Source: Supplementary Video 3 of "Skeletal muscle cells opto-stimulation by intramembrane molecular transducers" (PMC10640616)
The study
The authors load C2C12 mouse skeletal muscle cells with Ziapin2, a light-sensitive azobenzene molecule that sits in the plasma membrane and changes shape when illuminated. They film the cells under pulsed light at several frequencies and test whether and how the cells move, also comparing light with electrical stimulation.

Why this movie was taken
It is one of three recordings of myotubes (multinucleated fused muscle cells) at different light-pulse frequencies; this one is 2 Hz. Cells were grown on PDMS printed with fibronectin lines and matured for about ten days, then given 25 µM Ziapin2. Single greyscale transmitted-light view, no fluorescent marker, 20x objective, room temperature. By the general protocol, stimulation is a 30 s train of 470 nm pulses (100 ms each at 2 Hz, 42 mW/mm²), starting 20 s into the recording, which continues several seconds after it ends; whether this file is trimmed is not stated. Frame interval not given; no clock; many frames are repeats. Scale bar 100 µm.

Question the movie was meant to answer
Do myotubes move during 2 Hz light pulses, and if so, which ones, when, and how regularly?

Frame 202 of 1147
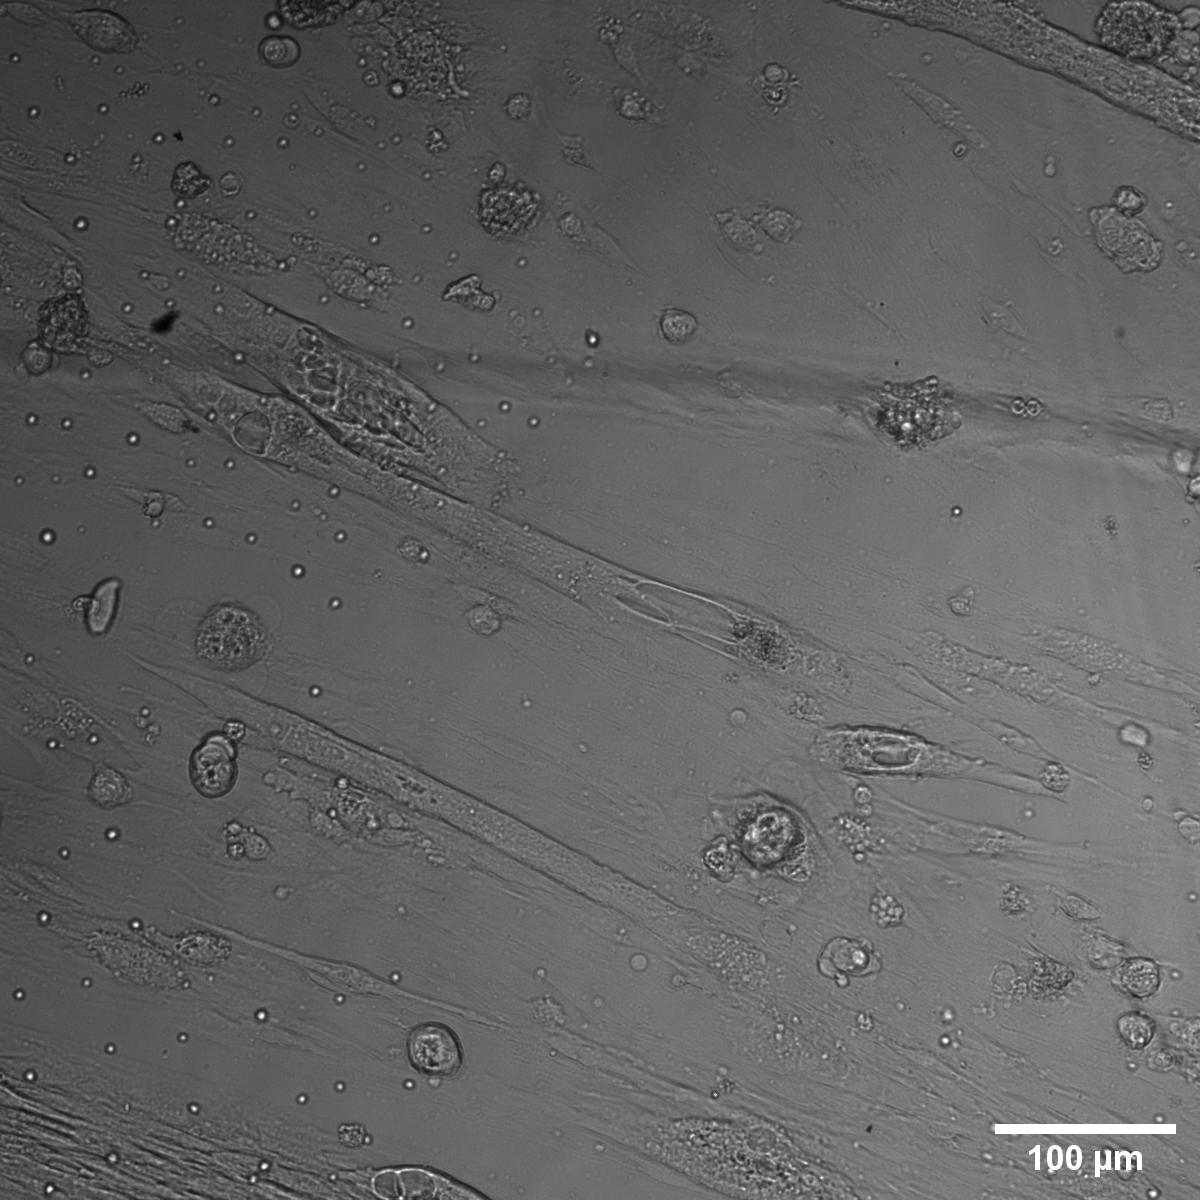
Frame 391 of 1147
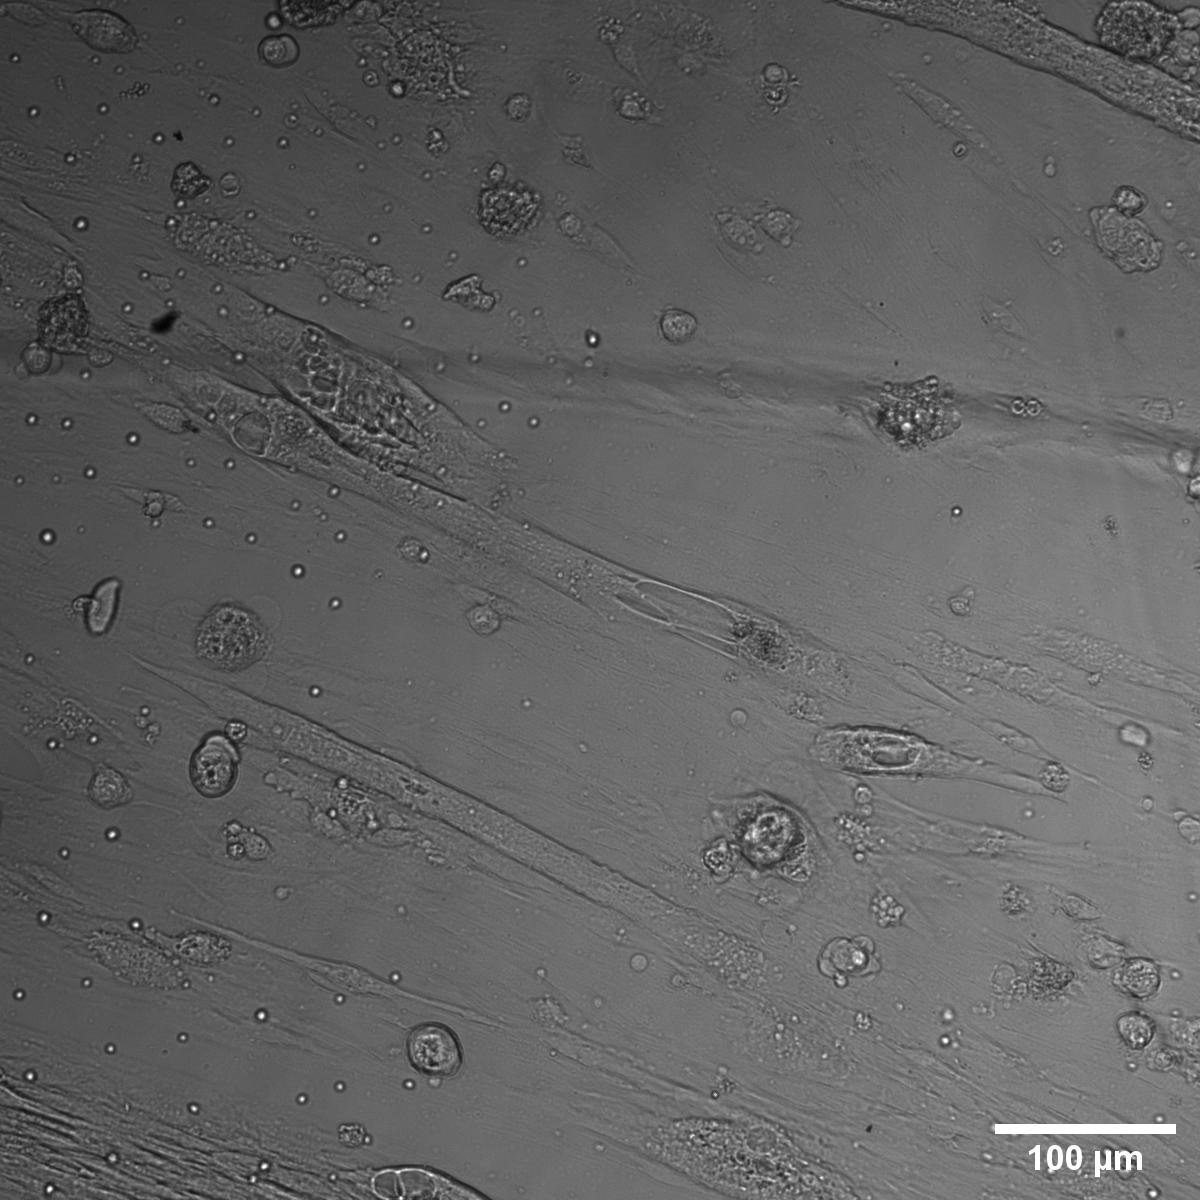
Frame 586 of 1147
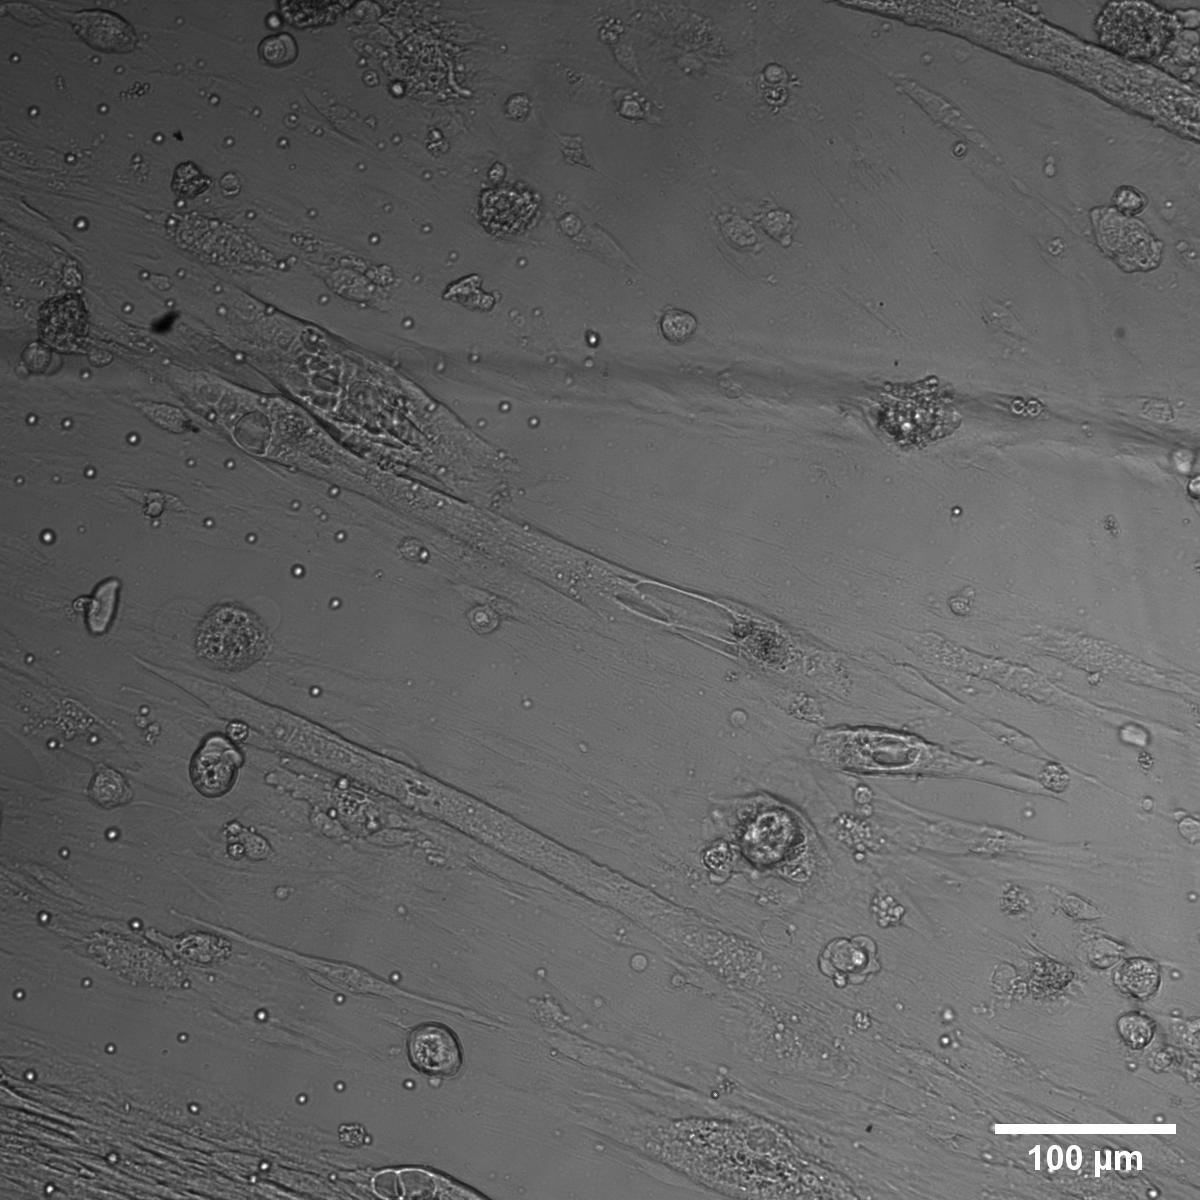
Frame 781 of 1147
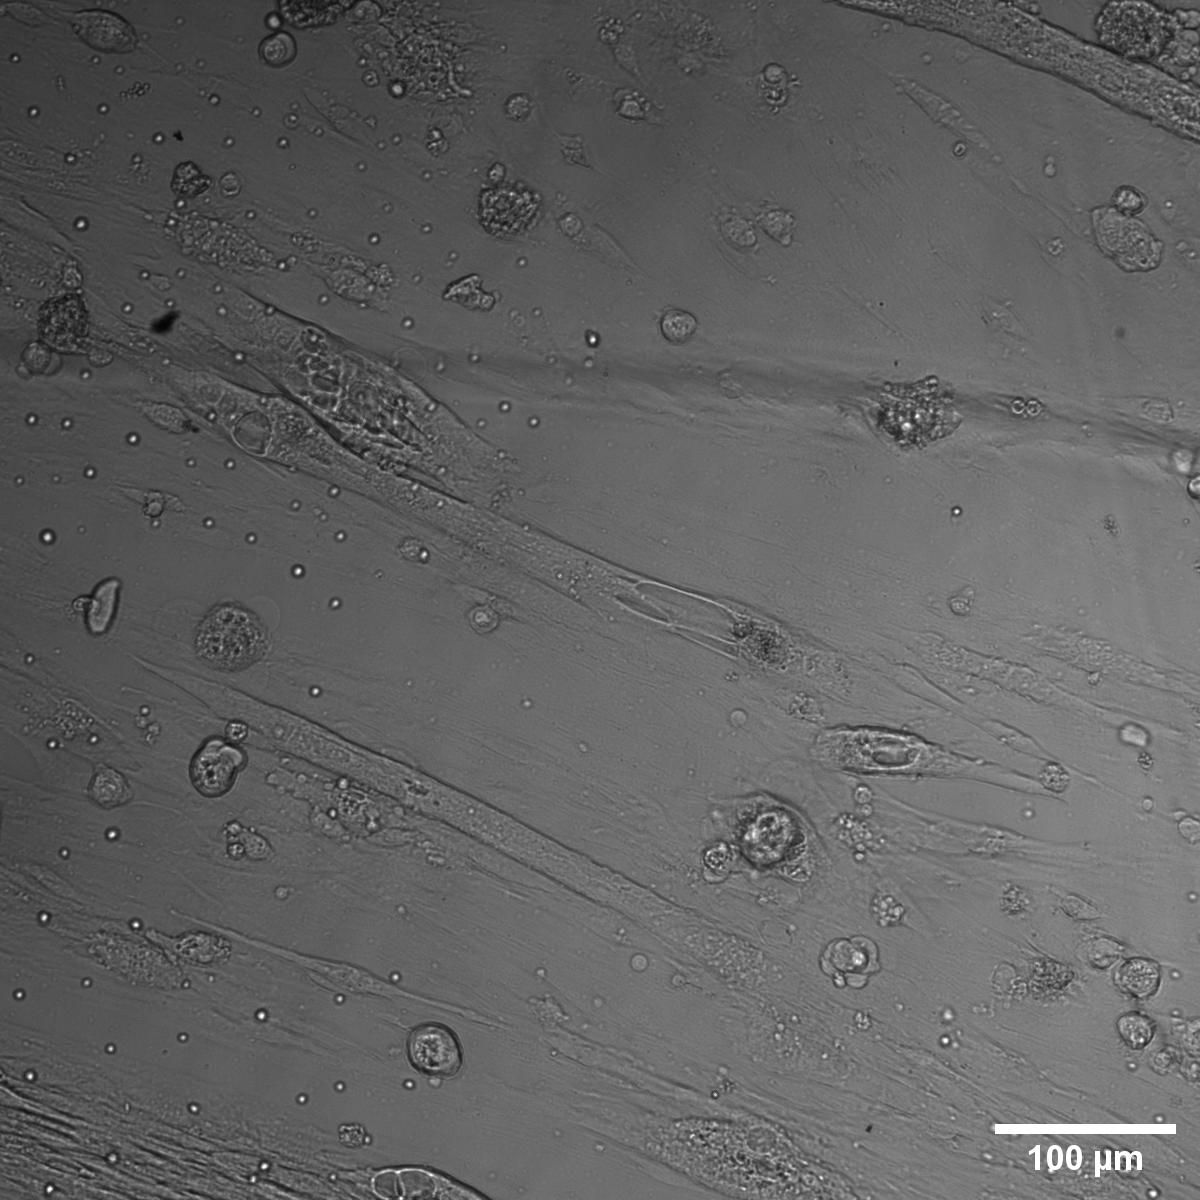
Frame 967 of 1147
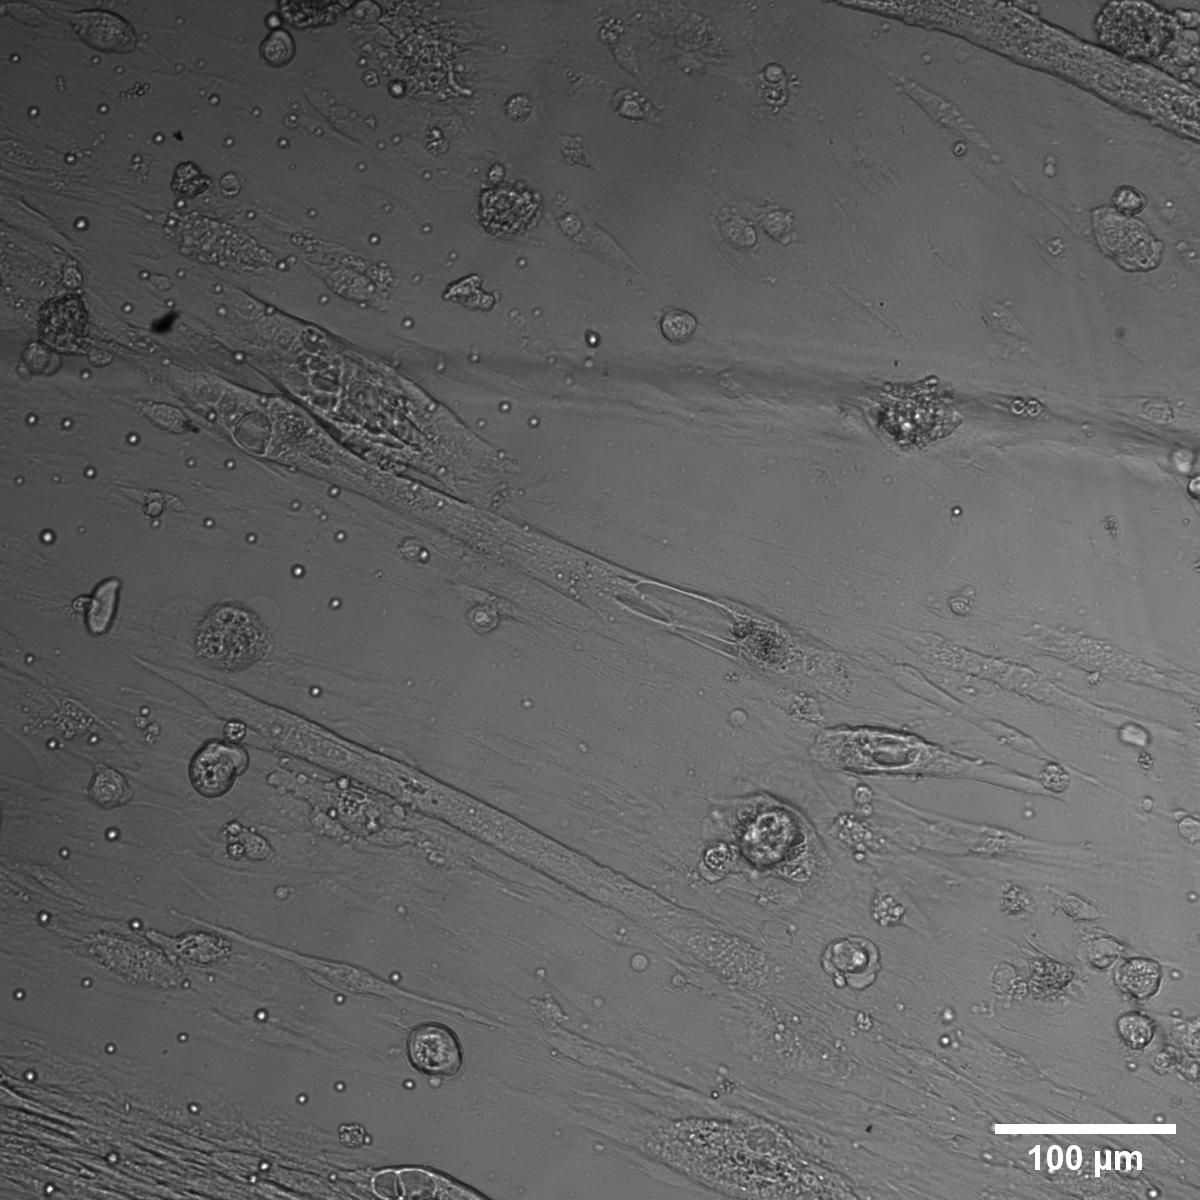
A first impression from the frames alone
Thin cells switch from about 3:2 to 1:1 following at a constant pulse rate. The notes record movement on about two of every three pulses until about frame 540, then on every pulse. A pulse rate held constant should not by itself change the ratio, so something in the cells probably changed over the first 16 or so pulses: shorter refractory time, easier excitation, raised residual calcium, or recruitment of a second cell. Improvement with use runs opposite to fatigue and coexists with stable 2:1 in the broad cell. A 3:2 pattern also raises the guess of a Wenckebach-like sequence, with delay growing before each dropped beat. It is not established that these cells contract themselves; a myotube outside the field could be pulling them.

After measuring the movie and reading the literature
A dropped-beat rhythm fades under steady light pulses
Under evenly spaced light pulses, tissue at the edge of one muscle-cell culture first twitches for two of every three pulses, each second twitch coming late before the missed one, and after sixteen pulses it follows every pulse.

What cannot be tested here comes first: there is no voltage or calcium signal, no view beyond the border and no second train. The cause is therefore open, and the result rests on 1 of 4 moving regions in one train.

The observation itself is right. The light shows as faint brightening, giving 60 evenly spaced pulses. One-third and two-thirds of the pulse rate appear only at the right edge and only early in the train. Tracked with a template taken from the late phase, the edge tissue answers pulses 1-2, 4-5, 7-8, 10-11 and 13-15, then 44 of 44 pulses from 17 to 60. All five missed pulses are complete failures.

The first reader's proposed test comes out positive. The second twitch of each group rises about 1.7 frames (90 ms) later than the first, in five of five groups, and in the one group of three the delay grows again. Delay growing before a drop, with 3:2 passing through 4:3 to 1:1, is how Wenckebach-type incomplete recovery looks.

Early and late motion fields match (cosine 0.98) and converge near the right border, slightly inside the frame. One source is favoured; whether it lies outside the field is not shown. Two neighbouring cells keep 2:1 and the lower myotube keeps 1:1.

Several measurements speak against a simple account. Pulses 18-24 are nearly as delayed as the beats that preceded drops, yet none is dropped. In the 1 Hz movie one unit also shows delay-then-drop (6.2, 7.1, 10.2 frames, then a miss; 6.2, 7.8, then a miss), but it worsens with time, and its later beats are late even after long rests (11.6 and 14.2 frames), which recovery alone does not predict. Improvement with use is seen in one unit and the opposite in another. The model comparison favours added delay, but both models fit imperfectly. A second parallel fibre taking over the missed beats is not excluded.

The paper reports failures or delays at 2 Hz and plots mean rates and broad classes, not per-pulse ratios. Fig. 4, the set-up, was read by caption only. The nearest other paper opened, PMC4650824, shows myotubes improving over hours of optical training, not beat by beat. No Wenckebach-type rhythm in skeletal myotubes turned up, within a limited search. What is left as new is the ratio sequence and its delays in this one unit.

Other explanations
1. Two sources with different rhythms: against, field cosine 0.98, no residual twitch on missed pulses, growing delay. For: pixel-level template overlaps were only 0.40-0.49, in noisy data. About 10%.
2. A second parallel fibre recruited for the missed beats: same place, direction and similar size after the switch; cannot be excluded. About 10%.
3. Pulse timing or strength changed near frame 540: spacing constant, no visible brightness step; local dose at the border is not measured. About 4%.
4. Imaging artefact (alias, lit-frame glow, stage movement): neighbouring cells keep 2:1 or 1:1 in the same frames, the static control shows no such pattern, and the 2:1 cell's delay is stable (SD 0.32). About 2%.
5. Apparent delay from incomplete mechanical relaxation: late 1:1 beats show no second-beat delay and the fixed-delay model fits worse, but it may add to the measured delay and leaves the drops unexplained. About 4% as the whole account.
6. A self-paced oscillator drifting against the light: the motion is confined to the train and follows 44 of 44 later pulses. About 5%; the late, sparse beats in the 1 Hz unit fit this rival better than they fit simple recovery.

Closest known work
Nearest opened: PMC10640616 (source): same recordings, reports failures and delays at 2 Hz. Left as new: the fixed 3:2 and 4:3 ratios, delay growth before each drop, and the switch to 1:1.
PMC4650824 (opened at keyword passages): channelrhodopsin-paced C2C12 myotubes; 2 h of 1 Hz training improves contractility and resting potential, 2 Hz less effective. Same cells and activity-dependent gain, but over hours and with no beat-by-beat dropping in those passages.
PMC10427763 (opened; keyword search gave no match, so not really read): optogenetic training of myotubes over days.
PMC3009597 (abstract only): skipped-beat phase locking in signalling reflects recovery.
PMC9984557 (abstract only): Ziapin2 pacing of human stem-cell-derived heart cells.
PMC3534077 (abstract only): about 80% of C2C12 myotubes contract to 1 Hz electrical pulses.
Wenckebach block in heart is established knowledge; searches found no match in skeletal myotubes.

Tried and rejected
Shortening of first-beat delay over the first 18 pulses: the 2:1 cell showed the same drift, following frame-timing drift against a fixed comb; dropped. The a check fits used that comb, and their free-delay version gave missed pulses nonzero amplitudes (16-59 against 177-300), which I read as kernel misfit because the trace itself shows no re-rise. Light onsets within the five pairs were 10,10,10,8,10 frames apart, too little above 9.46 to explain a 1.7-frame delay. An automatic scan for skipping tiles missed the 1 Hz unit because another cell moves the same pixels every pulse; it was found from the trace and measured separately, so other units could also have been missed. A fall in mean brightness near frame 620 does not align with the switch.

